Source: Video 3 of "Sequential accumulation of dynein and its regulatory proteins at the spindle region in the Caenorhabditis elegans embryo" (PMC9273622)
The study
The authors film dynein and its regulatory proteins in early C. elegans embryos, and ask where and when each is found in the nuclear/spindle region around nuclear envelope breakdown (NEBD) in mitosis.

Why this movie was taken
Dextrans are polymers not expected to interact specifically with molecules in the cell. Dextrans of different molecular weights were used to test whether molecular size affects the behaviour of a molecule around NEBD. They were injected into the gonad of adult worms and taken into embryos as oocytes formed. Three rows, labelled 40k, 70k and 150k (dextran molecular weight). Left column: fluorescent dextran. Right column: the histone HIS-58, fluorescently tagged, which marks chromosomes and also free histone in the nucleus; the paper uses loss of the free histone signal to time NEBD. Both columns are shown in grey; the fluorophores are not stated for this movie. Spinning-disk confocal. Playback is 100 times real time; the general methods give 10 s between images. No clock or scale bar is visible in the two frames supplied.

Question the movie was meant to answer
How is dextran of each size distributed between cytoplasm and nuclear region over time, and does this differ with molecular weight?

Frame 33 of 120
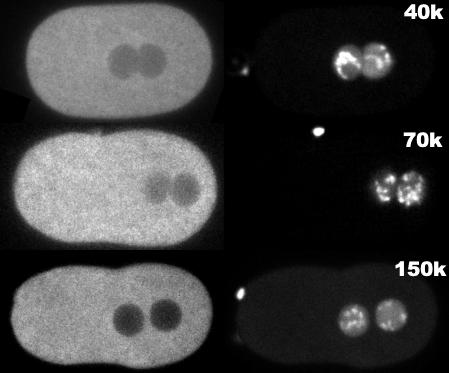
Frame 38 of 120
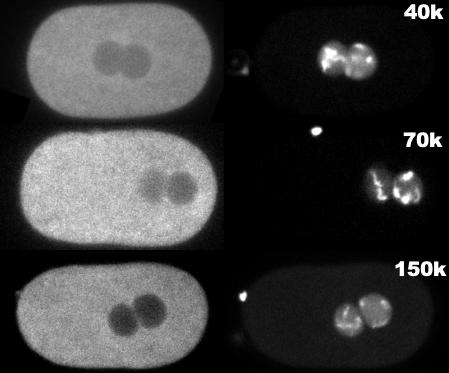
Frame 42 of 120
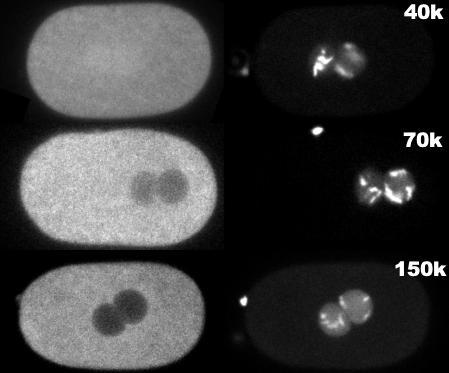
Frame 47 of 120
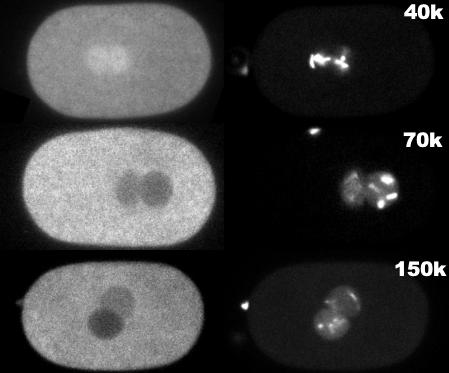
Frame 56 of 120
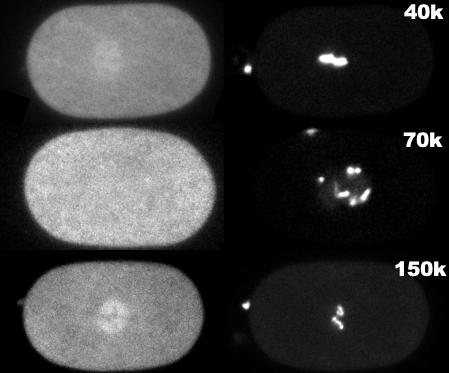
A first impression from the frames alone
Two touching pronuclei open at different times. Frames: at 45 both pronuclei are dark. At 47 the sperm pronucleus is intermediate with a round, sharp outline while its partner is still dark. At 48 only the oocyte pronucleus is clearly excluded, and by 52 both are enriched. Inference: permeability loss is set locally on each envelope, perhaps by distance to centrosomes, envelope composition or import history, and not only by a cytoplasm-wide signal. The uniform grey disc favours distributed pore leakage over one large tear.

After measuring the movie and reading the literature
Sperm nucleus often opens before egg nucleus
In 4 of 7 newly fertilised worm eggs measured, the sperm-derived nucleus let a tracer in about 8 to 24 seconds before the egg-derived nucleus touching it (2 were ties and 1 went the other way); the cause was not tested here, although centrosomes that arrive with the sperm are a known trigger.

What is not shown comes first. Nothing in these movies tests the cause, and 4 of 7 embryos is too few to prove that the sperm side leads as a rule.

The observation is real. In the 150k embryo, the pronucleus that opens first began at the posterior edge; its partner began beside the polar body and crossed the cell. Dextran reaches half of its rise about 2.1 frames, or 21 s, earlier in the sperm-derived one, and free histone leaves about 2 frames earlier. Both discs were sharp and equally dark beforehand, so focus and display are poor explanations. The sperm disc already lightens by frames 44-45, slightly earlier than the first reader said.

Among seven touching pairs, sperm leads in four: 150k, LIN-5 (2.4 frames), NUD-2 CC (1.5) and CC-IDR1 (0.8). DNC-1 and 40k are near ties, and 70k is reversed by 0.75 frame, with one nucleus out of focus. Histone agrees in LIN-5 and CC-IDR1 but cannot decide CC, 40k or 70k. With nocodazole, where the pronuclei stay apart, sperm leads in two of four; LIN-5 is a tie by tracer and oocyte-first by histone, and DNC-1 is oocyte-first by tracer in tiny fragments.

A local influence is well founded in earlier work. The source reports and plots the oocyte delay in separated pronuclei, about 2 min in 2 of 2 embryos, and attributes it to missing centrosome signals. Pore disassembly starts beside centrosomes (PMC10355831). Nearest in geometry, spd-3 mutants lose paternal lamin first, which its authors link to centrosomal PLK-1, but their controls show no lamin asymmetry (PMC10488725). Here tracer entry differs without that mutation. Permeability and lamina loss are different steps, so the two results can both hold. Centrosome distance alone does not explain the LIN-5 embryo, where both nuclei flank both centrosomes.

The argument that a uniform disc favours many leaking pores fails: diffusion should even out dextran between frames (inference), and the disc has a small rim and sector gradient.

The source does not, in what I read, state the short lag; its plots in Fig. 6c and S4g align pronuclei to NEBD. The papers most likely to contain it could not be opened. This is a modest new case of a known phenomenon. Fast z-stacks with centrosome and pore markers in many uninjected embryos would test it.

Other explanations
1. Nucleus-intrinsic difference (size, envelope make-up, import history): about 25%. For: touching nuclei beside the same centrosomes differ. Against: no marker here; 2 of 7 pairs tie. 2. Random per-nucleus timing with no parental bias: about 20%. For: 4 sperm first, 2 ties, 1 reversed is not clearly different from chance. Against: the largest lags (1.5-2.4 frames) are all sperm first. 3. Focus, tilt or display artefact: about 5% for the 150k embryo. Against: equal sharp discs beforehand and two channels agree. It weakens 70k, whose reversed order may not be real. Distributed leakage against one tear: cannot tell. Diffusion should even out dextran within one 10 s frame interval (inference), and the disc has a slight rim and sector gradient.

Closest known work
PMC10488725 (opened, passages), nearest in geometry: in spd-3(oj35) zygotes lamin leaves the paternal pronucleus several seconds before the maternal one, attributed possibly to centrosomal PLK-1; not seen in its controls. It differs by measuring lamin, not entry of a tracer, in a mutant. PMC9273622 (source, opened): sperm pronucleus first when nocodazole separates the pair, about 2 min. PMC10355831 (opened, passages): pore disassembly starts near centrosomes and spreads to the juxtaposed envelopes; no sperm-oocyte lag in the passages read. PMC7544505 and PMC8956289: abstracts only. PMC2973840 (Portier 2007) and PMC3418306 (Hachet 2012): tried, not in the open collection; Hachet 2007 known only as cited. Left as new: an 8-24 s permeability lag between touching pronuclei in 4 of 7 embryos without spd-3 mutation or nocodazole. The unread papers may already contain it.

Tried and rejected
Automated disc clustering worked for 150k but failed in several 40k and 70k frames, so centres were set by hand. A first histone measurement used a wrong channel offset that hit its search bound and was discarded; redone in checks. In a check the nocodazole DNC-1 offset also hit its bound (100, -4), so its histone value is not used. Histone intervals for nocodazole NUD-2 and DHC-1 span zero widely (-8.24 to 10.1 and -3.46 to 23.04) and do not confirm the lags there; NUD-2 in Movie S2 is judged by eye (free histone gone by about frame 66 against 76) and by the source's S6h. Its tracer value of 1.4 (22 of 40 jitters) reflects pre-NEBD entry and is not used. Untreated NUD-2 gives no tracer half-rise and histone 0.0 (-1.92 to 3.65). LIS-1, untreated DHC-1, IDR, injected full-length and CC-IDR1-H panels were not quantified. Panels were chosen by the authors; several embryos carry injected protein or dextran.

